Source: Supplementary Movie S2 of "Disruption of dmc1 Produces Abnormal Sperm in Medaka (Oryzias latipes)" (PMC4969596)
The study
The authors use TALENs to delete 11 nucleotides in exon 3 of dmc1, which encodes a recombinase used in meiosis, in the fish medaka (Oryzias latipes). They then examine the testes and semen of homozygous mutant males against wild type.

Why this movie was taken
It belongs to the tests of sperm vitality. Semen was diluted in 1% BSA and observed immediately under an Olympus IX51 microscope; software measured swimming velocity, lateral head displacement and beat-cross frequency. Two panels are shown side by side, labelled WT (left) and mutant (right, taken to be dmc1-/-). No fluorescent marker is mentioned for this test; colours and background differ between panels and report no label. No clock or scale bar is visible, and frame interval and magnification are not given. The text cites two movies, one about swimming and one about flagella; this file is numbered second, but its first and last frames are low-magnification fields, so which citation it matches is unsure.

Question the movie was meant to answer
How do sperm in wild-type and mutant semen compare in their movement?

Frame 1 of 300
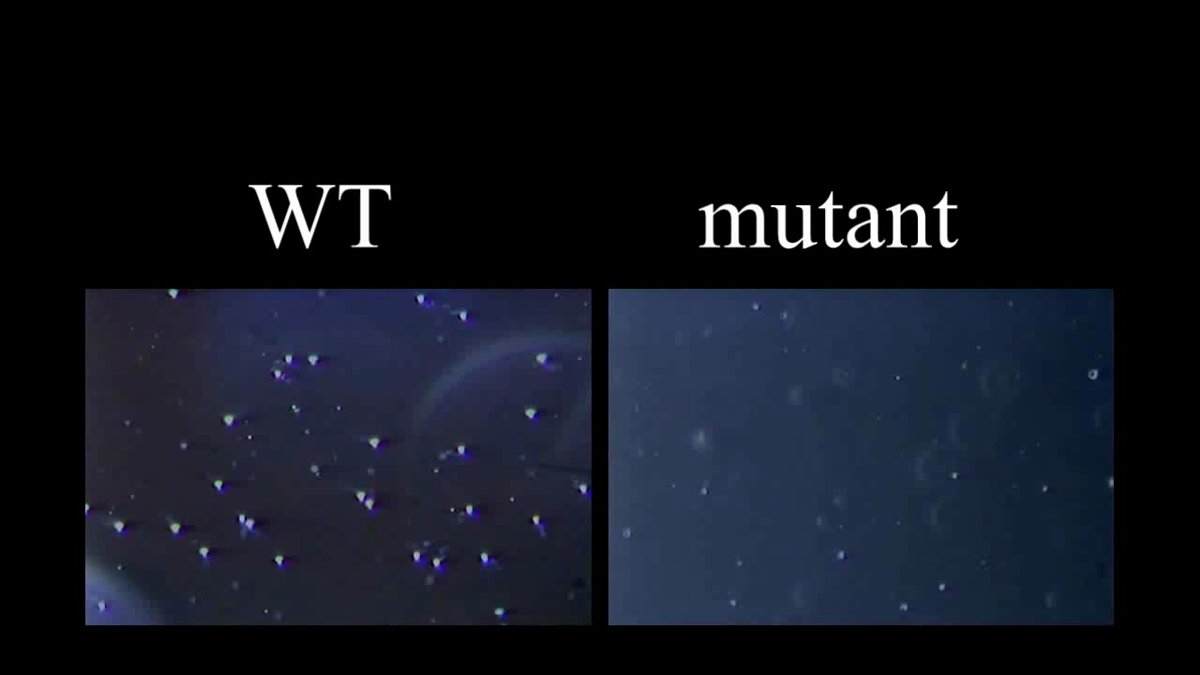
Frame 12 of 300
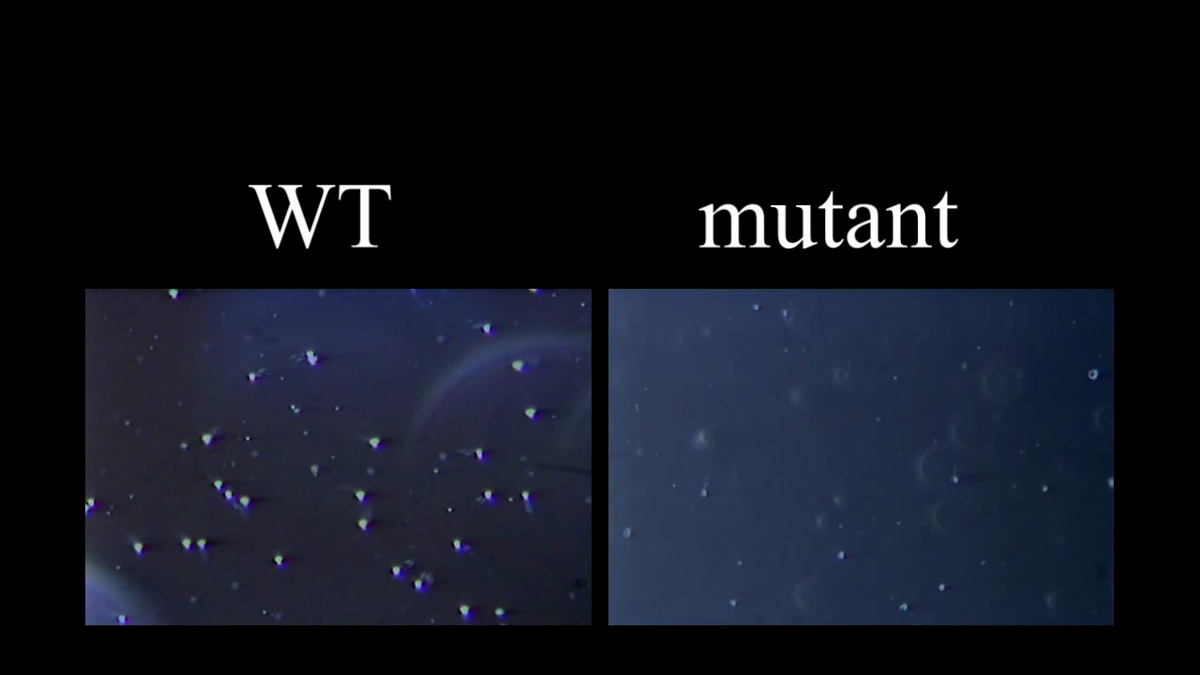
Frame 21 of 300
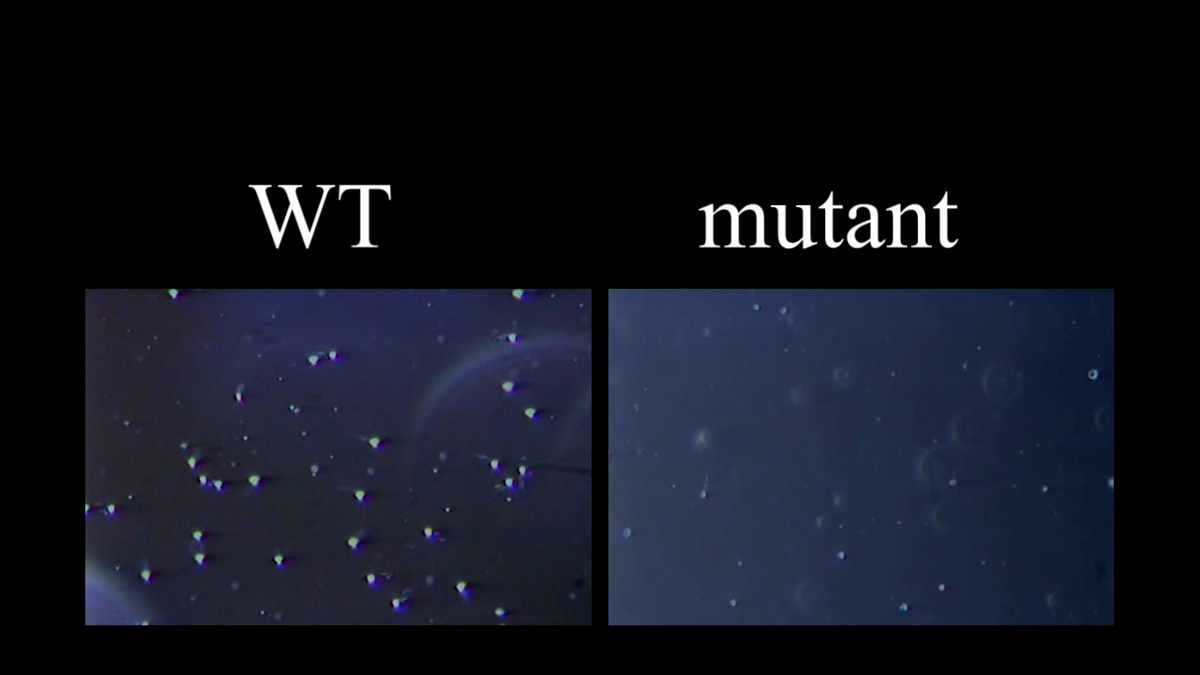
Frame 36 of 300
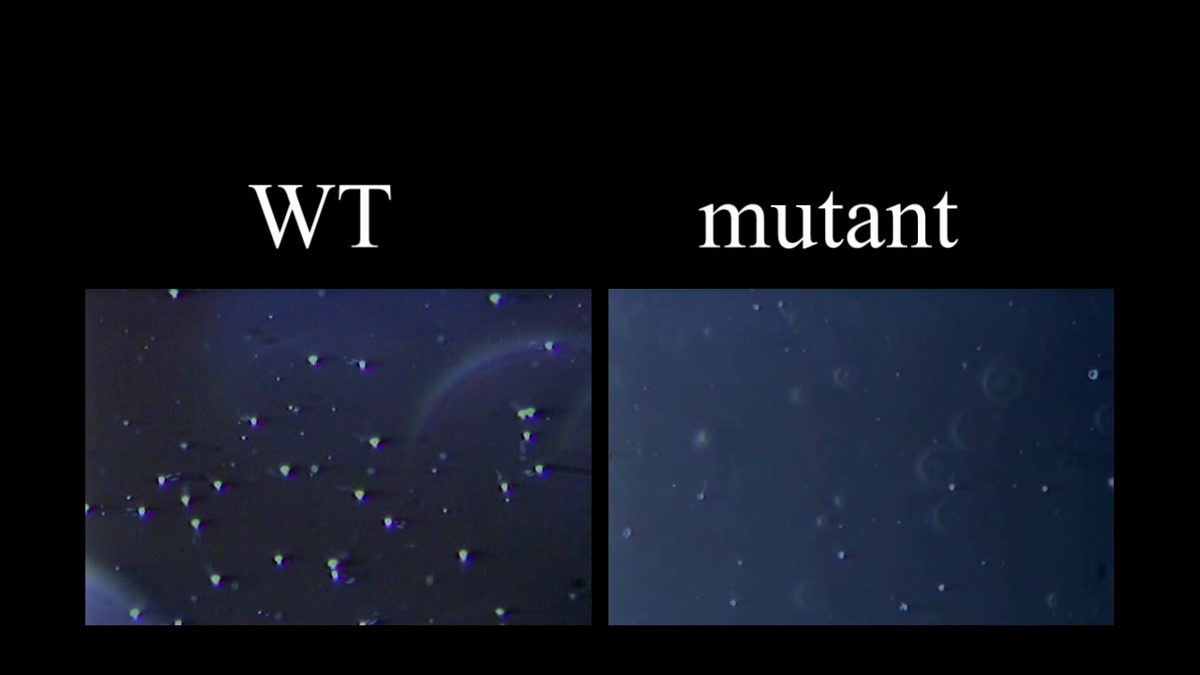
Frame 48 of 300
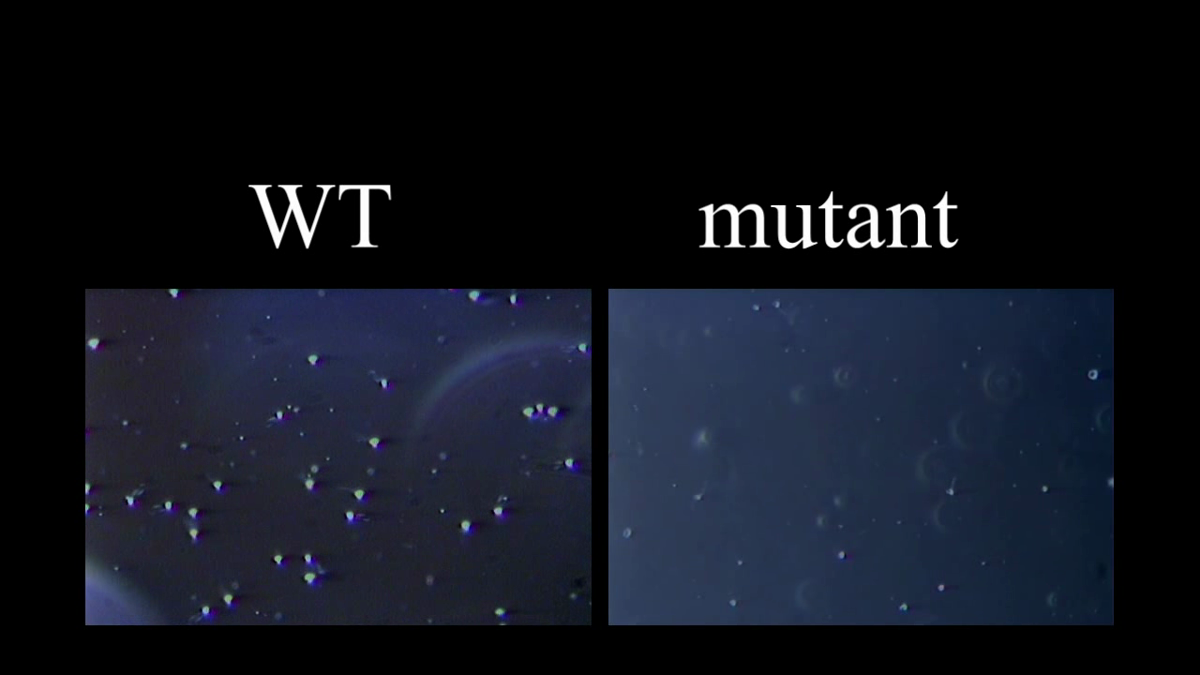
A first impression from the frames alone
Circling is common: at least three more wild-type sperm trace closed or nearly closed circles, in both senses and over about a fourfold range of diameter. The notes single out one circling sperm. Linking the frames shows others. (a) The known cell turns counter-clockwise in the image, about 6 head-widths across, about 68 frames per lap. (b) A broad-headed cell turns clockwise, about 9 head-widths across. It starts in the close pair at frame 1, passes beneath a fixed head near frames 57-79 and 204, and nears completion of a third lap by frame 300. (c) A sperm with a sharp tail enters near frame 93 beside the fixed head with the straight extension, goes clockwise through the loose group (frames 204-217) and is back beside that head at frame 300: one lap of about 190 frames, 17-18 head-widths across. (d) A broad-headed cell makes one clockwise loop of about 25 head-widths over the whole movie. Another broad-headed cell makes a similar wide counter-clockwise arc but briefly leaves the close-up near frames 138-163, so its identity is less certain. Path speed is nearly the same in all of them, roughly a quarter to a third of a head-width per frame, so curvature varies far more than speed. Many turns that the notes describe as separate events are pieces of these loops, and they continue after passing other cells. Inference: each sperm has its own stable path curvature, as a fixed beat asymmetry would give; a surface effect is not excluded. Velocity measured from start to end points would under-rate tightly circling cells.

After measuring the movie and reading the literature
Circling medaka sperm keep their own turning circle
In the wild-type half of the movie about 8 of the 18 freely swimming sperm present at the start go round in circles, each keeping its own circle size and its own direction, at similar speeds.

Many wild-type medaka sperm in this movie swim in circles, and those that circle keep their own circle and sense. Of 18 free swimmers at frame 1, eight later complete about a lap or more (seven if one doubtful cell is dropped), and one more enters at frame 19. I tracked the 185 non-repeated wild-type images and subtracted a slow flow.

What speaks against the claim comes first. A slow wobbling cell and one irregular cell have no stable curvature, so this is not true of every swimmer. One tight circler passes a stuck head each lap and cannot be proved to be a single cell. The mutant swimmers are too few to judge. The other wild-type movie has much gentler arcs.

The reader's four cells are all present: about 5.5, 8-9, 19 and 23-25 head-widths across. The third is visible from frame 1 and does not enter near frame 93. The uncertain wide counter-clockwise cell can be followed, apart from one crossing at frame 228 where one backward re-link slipped and three others held. Six circlers re-link backward in at least 156 of 159 steps.

The reader's proposed test was run. Signed curvature differs far more between cells than within them (intraclass correlation 0.95, bootstrap 0.90-0.97, or 0.92 with the awkward tracks kept). None of 118 windows in the nine circling tracks opposes the cell's sense. Curvature did drift by up to about 29% between halves of a track. Speed varies by 14-18% and is not significantly related to curvature. Both senses are about equally common. In Movie S1 the same pattern holds in 129 wild-type tracks (correlation 0.75, both senses).

The cause was not observed. A lasting asymmetry in a nearly planar beat, with the side facing the glass setting the sense, fits best. A wall alone should favour one sense and similar circles, but depth was not recorded. Testing this needs high-speed flagellar imaging, focus control and calcium or osmolarity changes.

The paper gives speed, head displacement and beat-cross frequency but no path shape in the text read or in Figs 2-5; its Table S2 was unavailable. The nearest known result is in trout, whose sperm circle according to calcium and osmolarity; mouse sperm circle either way by side. What remains is a per-cell measurement in medaka. Practically, straight-line speed is 81% or more of path speed over 30 frames but 2-95% over 100, so long windows under-rate circlers. This is a real, ordinary kind of behaviour.

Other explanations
1) Surface hydrodynamics alone: about 12% as sole cause. For: long in-focus tracks imply closeness to a wall. Against: one wall acting on like cells should give one sense and a narrow range; senses are about equal and diameters span at least fourfold. Upper and lower walls cannot be separated because depth was not recorded.
2) Flow or vortices: <2%. Specks drift slowly the same way (0.07-0.14 px/frame) while neighbours circle in opposite senses.
3) Identity swaps making false circles: <3% for tracks 10, 15, 20, 21, 23, 43 (156/159 or better backward), a few percent for 13 and 2, and open for 18.
4) Ageing or activation changing curvature: no significant trend in 13 tracks (p=0.19), but individual changes up to about 29%.
5) Malformed WT sperm: 2.2% in the paper, too few for 8 of 18; head size unrelated to curvature.
6) Selection: tight circlers stay in view and give the longest tracks. The frame-1 count (8 of 18) avoids part of this, but those that leave early (10 of 18, several arcs) cannot be classed, and one field of one sample is counted.
7) Medium or preparation sets the overall curvature: likely and compatible, given the S1/S2 difference.

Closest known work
Nearest: PMC8430650 (passages opened), rainbow trout sperm: tight circles in water, straighter in isotonic or ovarian fluid; path curvature tied to flagellar asymmetry, calcium and osmolarity, and constant when calcium is constant. Same: fish sperm circling with lasting curvature. Left as new: medaka, a per-cell signed spread of curvature at similar speed, and equal senses. Others, passages opened: PMC4354980, mouse sperm that do not roll circle either way by side down, and flip on rolling; PMC8249298, sea urchin sperm circle near a wall, radius 31.2 +/- 3.7 um, a narrow spread; PMC13187331, bull sperm circling and wandering; PMC11208518, medaka CASA with 30-image clips at 60 per second, no circling in the returned passages; PMC11350882, medaka WT and dmrt3a track plot, no curvature in the returned passages.

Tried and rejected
First S1 ICC (-0.08) came from near-zero-speed windows; repeated with a speed floor, clipping and a turning-aware linker. First backward re-link broke tracks 18 and 23; a turning-aware version restored 23 (171/171) but not 18. Head size or brightness versus curvature: none. Trend of curvature in time: none significant. Calibration to the paper's 65.5 um/s not trusted without frame rate or scale. One opposed window in track 37 (frame 99) falls at a break in the backward link and may be a slip. First tracking script gave no output.

